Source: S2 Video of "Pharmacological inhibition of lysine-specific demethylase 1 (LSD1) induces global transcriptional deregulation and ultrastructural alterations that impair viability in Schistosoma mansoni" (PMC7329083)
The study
The authors treat cultured schistosomula (the juvenile stage, made by mechanically transforming cercariae released from infected snails) and adult worms of the parasitic flatworm Schistosoma mansoni with MC3935, a synthetic inhibitor of LSD1 derived from tranylcypromine. They examine viability, structure and gene expression.

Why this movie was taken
It accompanies the viability assays. It shows many schistosomula lying in culture medium after 48 h with MC3935 (the main experiments use 25 µM; the caption gives no dose). A separate movie, S1 Video, shows schistosomula given only the solvent DMSO for 48 h. This is a single-panel, transmitted-light, greyscale view with no fluorescent marker or label. The methods say parasites were watched every 24 h with an inverted stereomicroscope, and that motility, light opacity and membrane integrity were assessed. The movie is a short observation at one treatment time, not a record of the whole 48 h. Frame interval, real duration and scale are not given.

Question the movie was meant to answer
After 48 h with MC3935, what are the motility, body shape and optical appearance of the schistosomula?

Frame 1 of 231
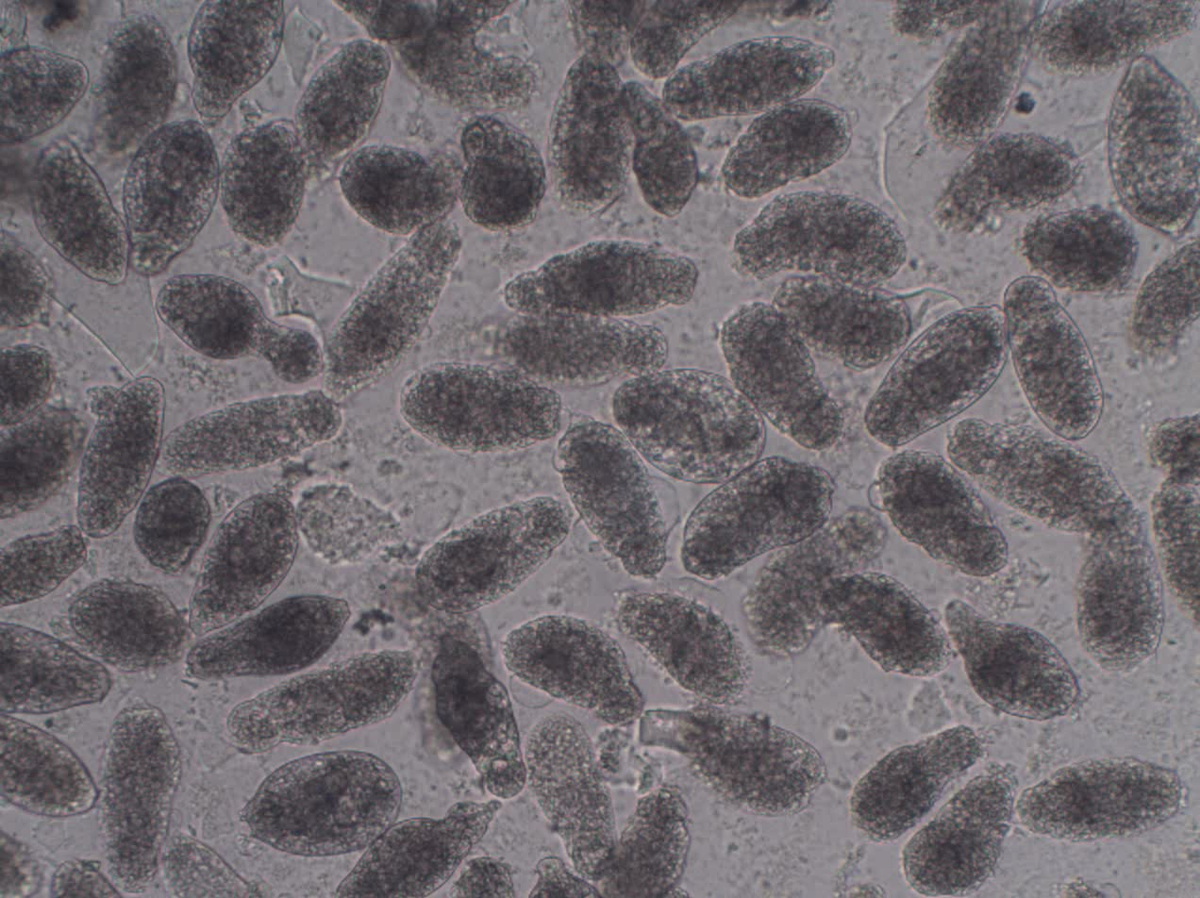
Each body here is a schistosomulum, a whole juvenile worm that has lost its cercarial tail and is adapting to life in a host. A living tegument, one continuous syncytium fed by cell bodies beneath the muscle, covers it. Circular and longitudinal muscle layers under that surface, driven by the nervous system, normally lengthen, shorten and bend the worm. The experiment tests what happens when MC3935 blocks LSD1, which typically removes methyl groups from histone H3 lysine 4; misregulated transcription would be expected to erode tissues over hours to days rather than paralyse muscle at once.

At 48 h many worms look damaged. Most are short, stout ovals packed with coarse dark granules that hide the internal organs, which suggests disordered tissue, though thickness and contraction also darken a body in transmitted light. Several have a ragged, granular margin, one carries a clear blister at its end, and a pale, flattened remnant among them is probably a collapsed worm; loose granules nearby could be shed tegument or spilled contents. Damage is uneven: other worms keep a smooth, sharp outline, and some have a narrowed end or waist, either active contraction or a fixed deformity. One still frame cannot separate these, or show which worms are alive.

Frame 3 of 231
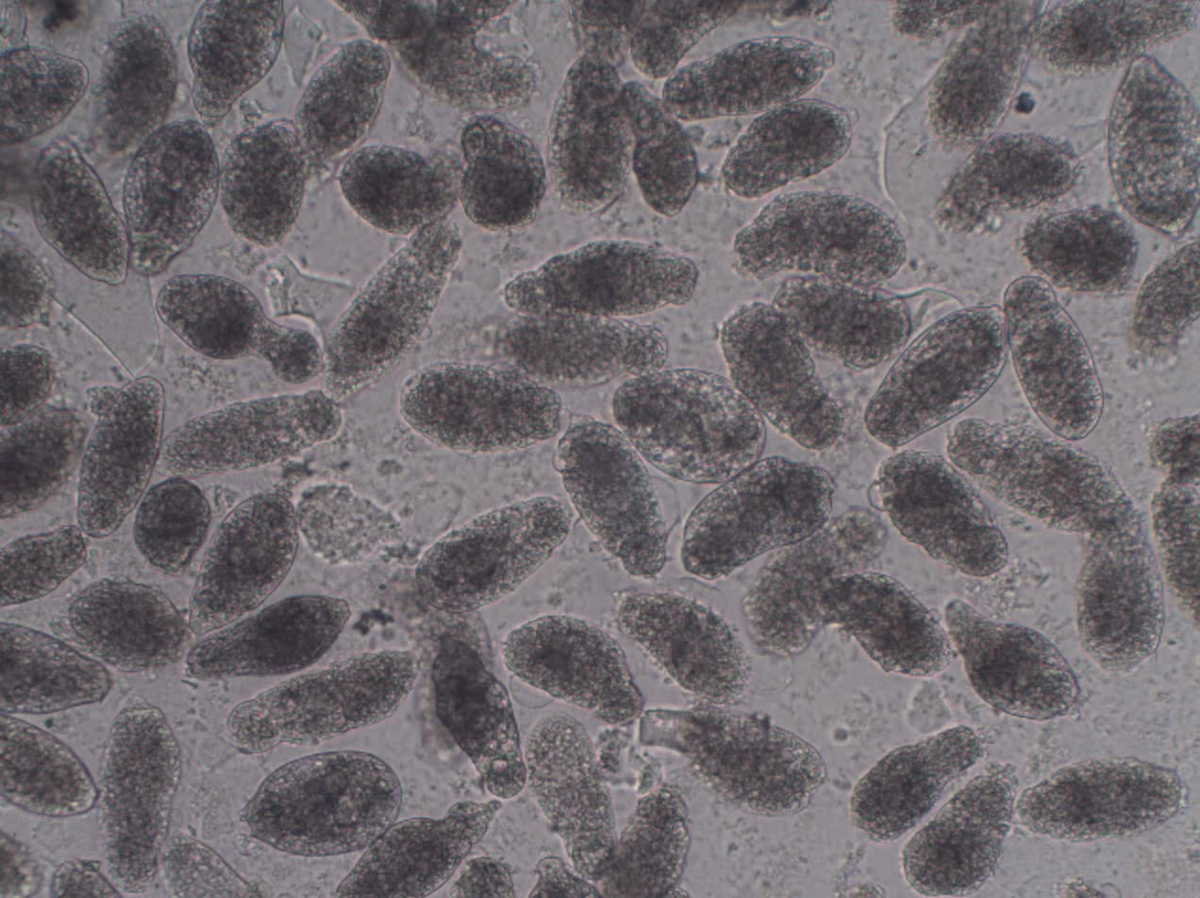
No schistosomulum visibly lengthens, shortens or bends over this very brief interval. The worm with the narrowed, finger-like end holds the same taper, and its neighbour keeps the same clear blister at its tip, so neither muscle activity nor swelling of the blister is detectable yet.

This does not by itself show paralysis, because the frame interval is unknown, but it is unusual. In the companion movie of worms given only DMSO, several schistosomula change shape visibly within two frames and one extends strongly within four, so if both movies were recorded at the same rate, active worms should already have moved here. The taper could be a slow or sustained contraction, or a shape left behind when the muscle stopped working. If it stays fixed over a much longer stretch, muscle or nerve failure, or death, becomes the more likely reading.

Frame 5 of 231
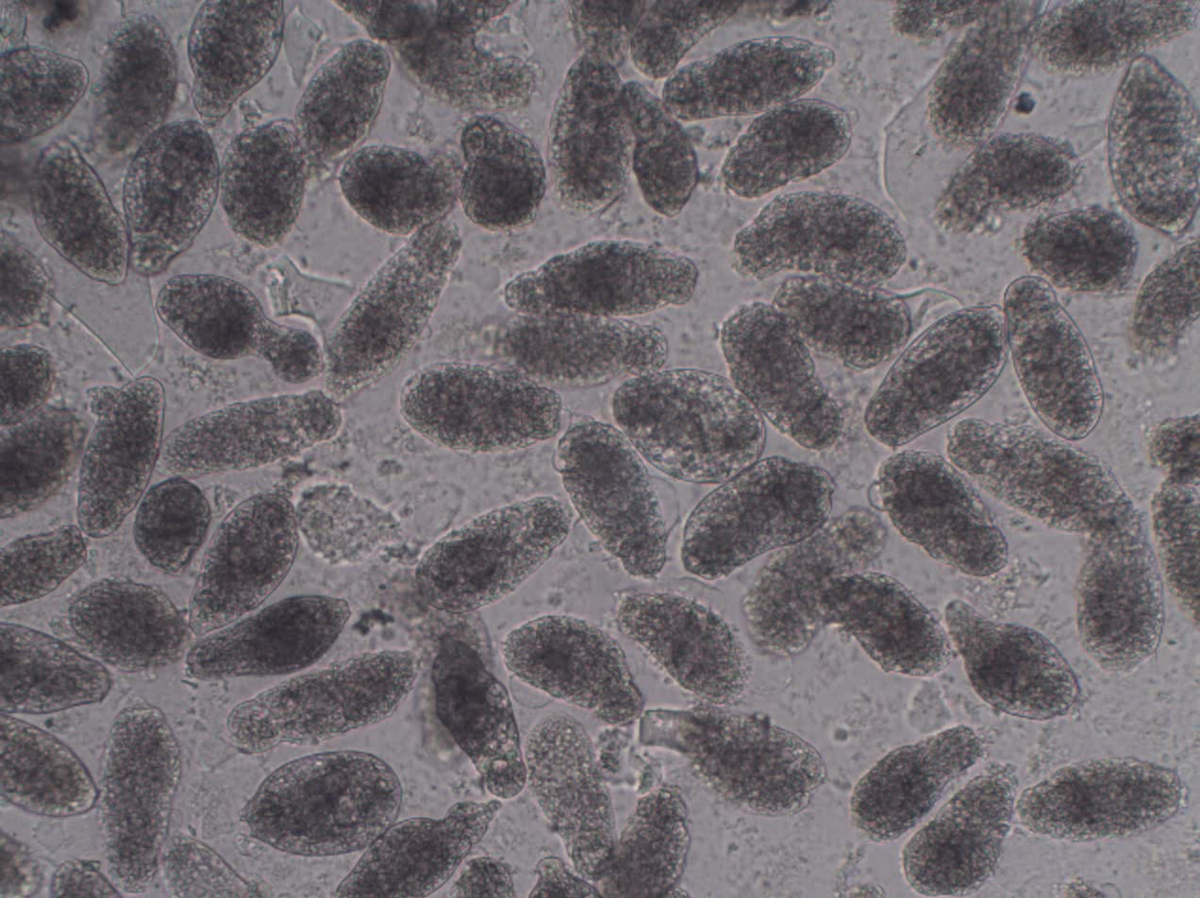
The schistosomula still show no contraction, extension or bending: the tapered worm keeps its finger-like end, the blister on its neighbour has not grown, and every outline matches the earlier one. The stillness includes worms that look the least damaged, such as the touching pair with smooth, sharp margins. Their continuous outline suggests that the tegument still encloses the body, but an intact surface does not show that the muscle beneath it is working, or that the worm is alive.

The stable blister also says little about how it formed. It could be surface membrane lifted by fluid after the tegument lost control of its ion and water balance, a process that would probably take minutes or longer. Only a few frames have passed, so slow or intermittent movement remains possible.

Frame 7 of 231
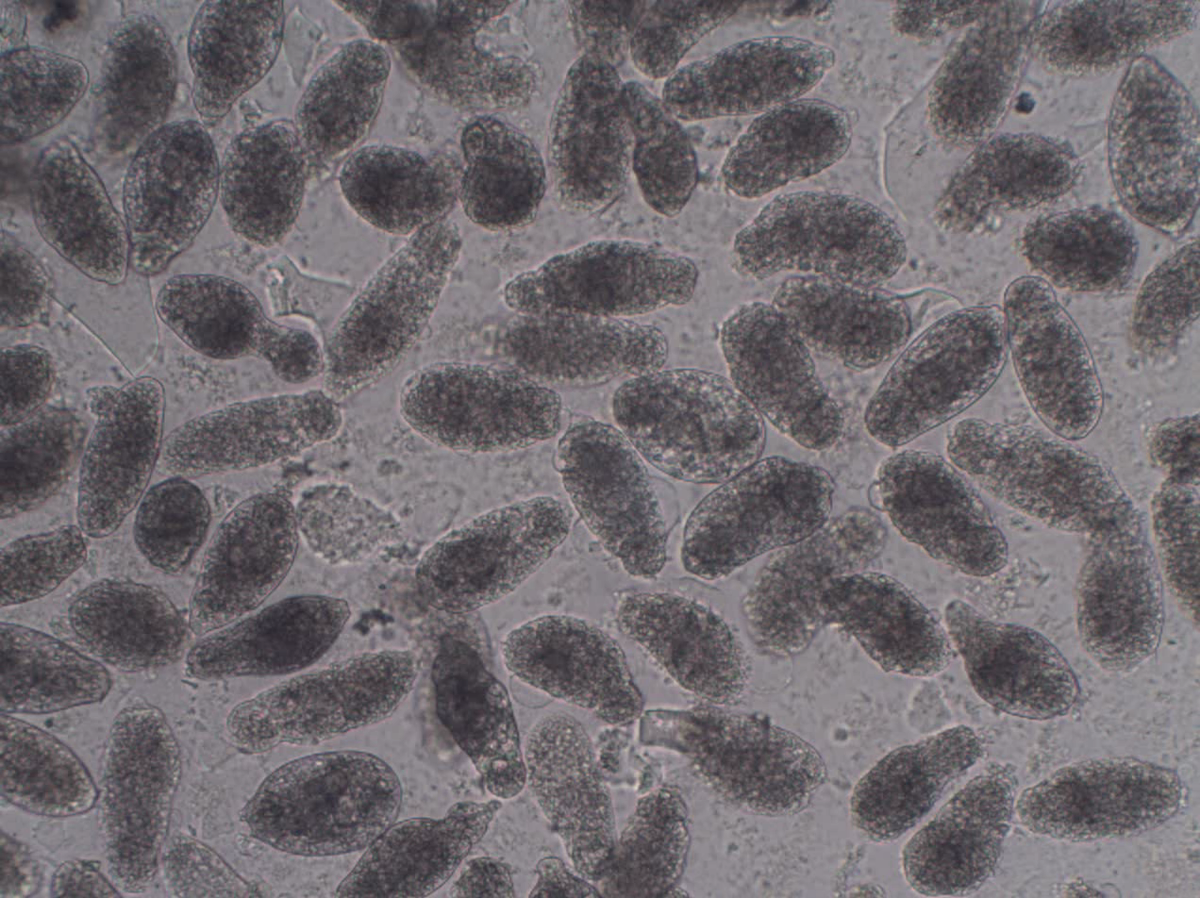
The schistosomula again make no visible movement. The smooth-edged pair stay in contact without sliding or pushing apart, and the tapered worm and its blistered neighbour keep their shapes. The loose granules around the worms also stay in place, so no nearby body is stirring the medium enough to be seen over this short interval.

The ragged worm near that pair, whose narrower end breaks up into coarse grains, does not visibly lose more material. Its surface breakdown therefore probably happened earlier in the treatment or is continuing too slowly to see here. The smooth worms close by show that animals sharing the same medium reach different states of damage, perhaps because they differed in condition or in how well they tolerated the drug. The interval is still too short to separate paralysis or death from a pause.

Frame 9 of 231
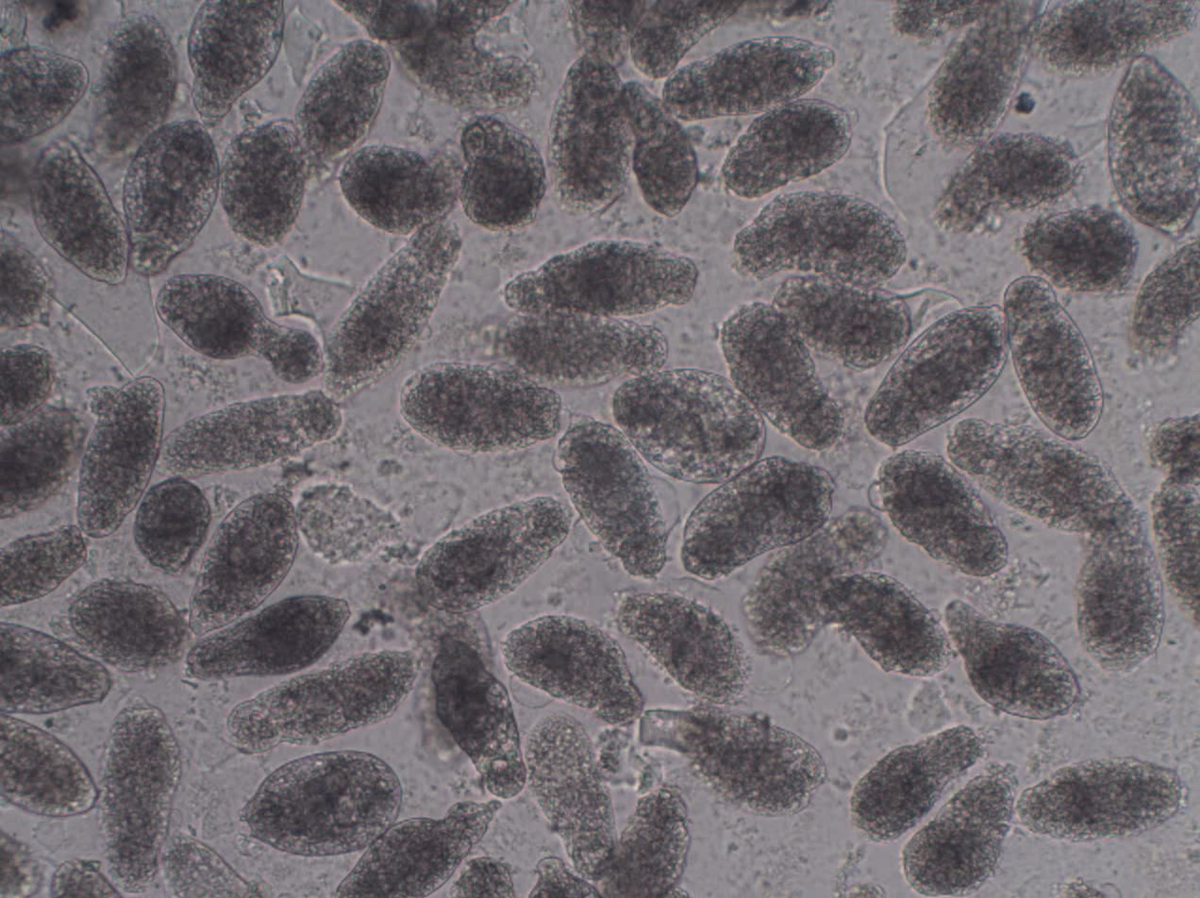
The schistosomula still show no movement, and the stillness extends inside them. In an active worm, body-wall contractions also push the soft parenchyma and gut contents back and forth, yet the swollen, smooth-edged worm near the middle of the group keeps the same pattern of clear, rounded spaces among its dark granules. The tapered worm and the blistered one also hold their shapes.

Those clear spaces are probably vacuoles or fluid-filled gaps in disrupted tissue, although lipid droplets or normal gland and gut contents could look similar without a label. If they are vacuoles, this worm's interior is degenerating while its tegument still keeps a continuous outline, so a smooth margin alone would be a poor sign of health. The interval remains too brief to tell lasting paralysis from a pause.

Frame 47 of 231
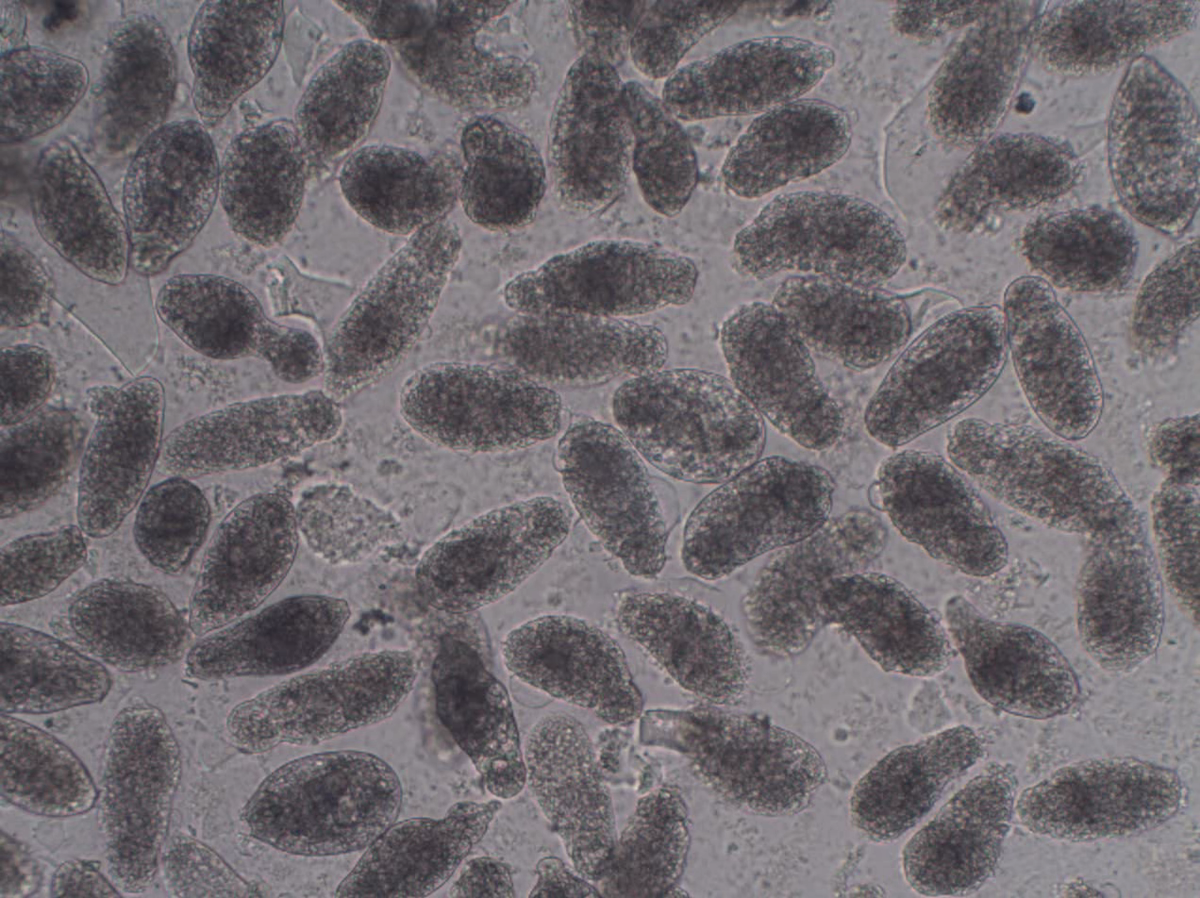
The tapered schistosomulum slowly extends its narrow end, so at least this worm probably keeps some working muscle. Its finger-like tip holds still for most of the interval, then creeps forward over the last several frames by roughly 2% of its body length. The neck keeps about the same width and the rear margin stays almost in place, so only one end is lengthening. Longitudinal muscle relaxing there, with the body wall behind it pressing on the soft parenchyma, could push the tip out in this way. Its neighbours stay in place, which argues against drift of the whole field. The earlier idea that the taper was a fixed deformity now looks less likely, although passive relaxation of failing tissue could also let it lengthen.

Most other worms show no clear change over this longer interval: the blister beside the tapered worm has not grown, and the vacuole-like spaces in the swollen worm keep their pattern. The smooth-edged worm touching that swollen one lightens at one end and then darkens again while its outline barely moves, which may be weak shifting of contents inside it. Motility therefore looks weak and rare rather than absent, though stillness alone does not prove the others dead.

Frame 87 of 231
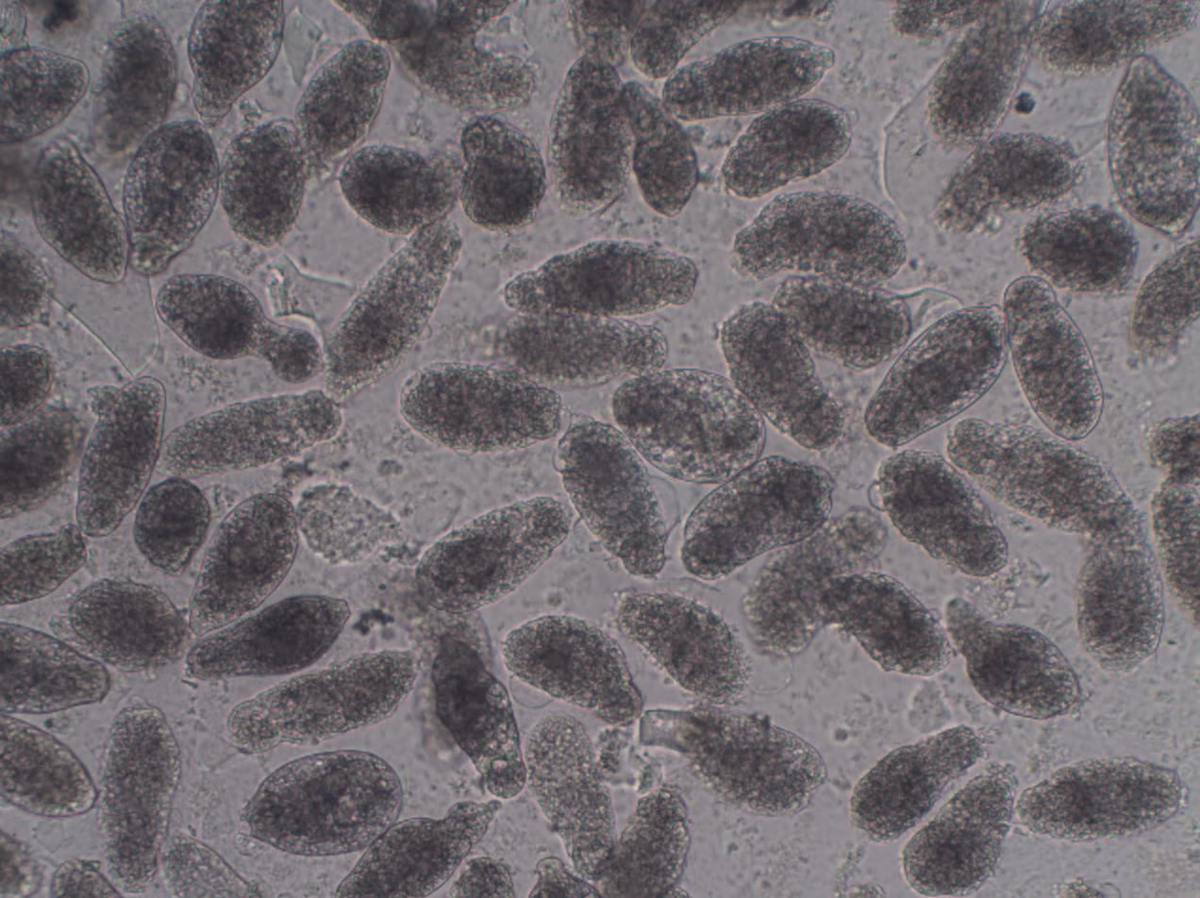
The tapered schistosomulum makes its first quick movement: just after the previous view it jerks its fingertip back by about 6% of its body length within about five frames, then pushes it out again slowly over the next thirty or so. As the tip retreats the finger becomes a short, blunt stub and the neck thickens, as expected when longitudinal muscle shortens this end and packs the soft parenchyma into it. The slow return fits relaxation of that muscle, probably helped by circular muscle squeezing the end longer, and it leaves the neck meeting the body at a sharper shoulder. A fast pull followed by a gradual recovery is hard to explain by slackening of dying tissue, so this worm is probably alive. The worm reshapes itself without travelling, so its contraction remains local.

A second worm also twitches. A smooth-edged schistosomulum lying against a rounder, smooth neighbour, well away from the tapered worm, draws in its pointed end by about 1-2% of its length late in the interval and then begins to ease back, while the neighbour it touches stays still. Most of the others, including the blistered worm, hold their outlines and positions. This longer stillness fits widespread loss of motility after MC3935, but it cannot distinguish paralysed worms from dead ones.

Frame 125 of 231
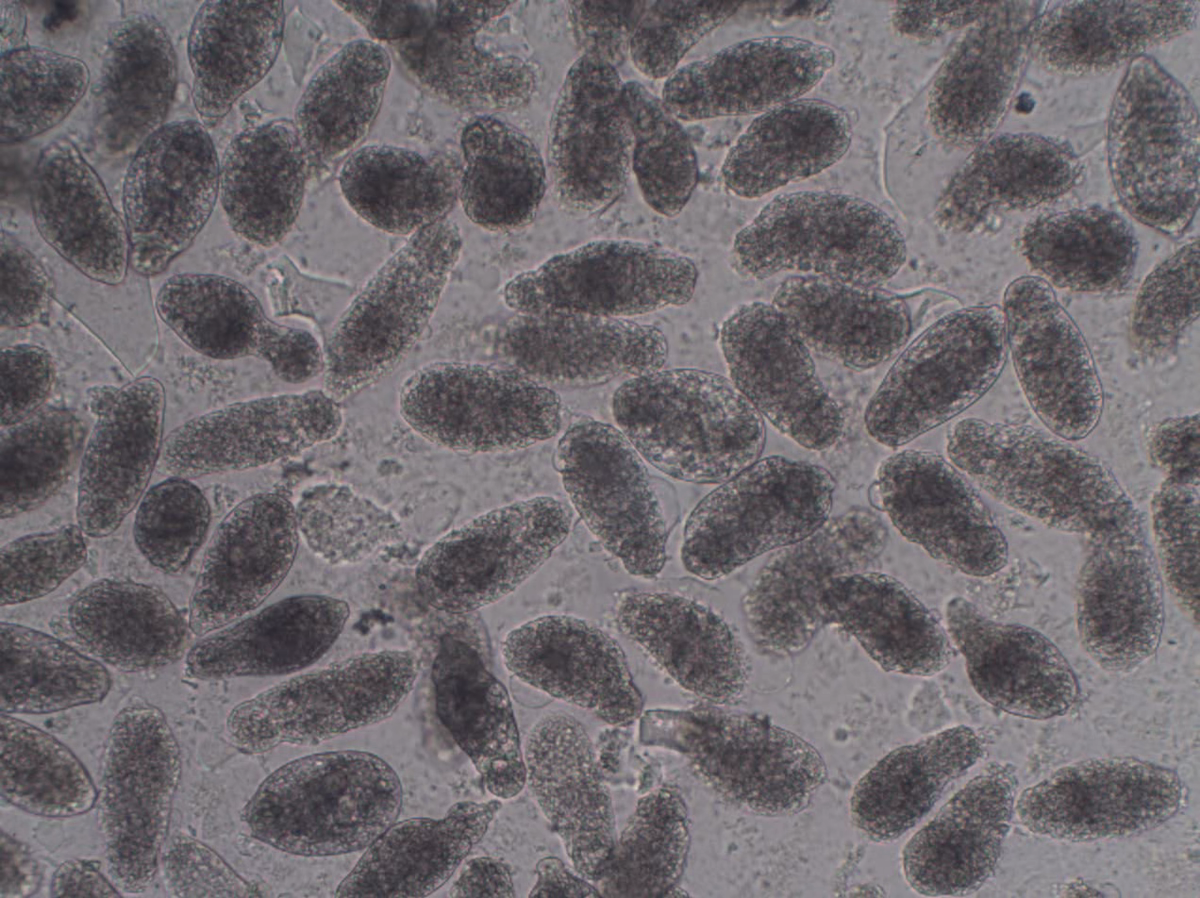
The tapered schistosomulum goes through a second cycle of squeeze, quick retraction and slow recovery, which makes working muscle the best explanation. First its neck narrows over about a dozen frames and the finger creeps slightly forward, as if circular muscle were tightening around the neck and driving the soft parenchyma into the tip. Then, within about five frames, the tip is pulled back by about 4% of the body length, the neck swells to its broadest, and the rear margin is drawn forward by about 1%. Shortening at both ends together with thickening of the neck fits contraction of longitudinal muscle better than simple release of the squeeze. By the end of the interval the tip has crept back to where it began, so the worm looks almost unchanged although it has moved strongly in between.

The smooth-edged worm that twitched earlier has eased its pointed end out again and makes no new twitch. The other schistosomula keep their positions and outlines. The blister has not enlarged, and the ragged worms shed no visible new material, so the tissue damage is stable on this timescale. Severe loss of motility across the group remains the best reading, but it does not tell us which worms are dead.

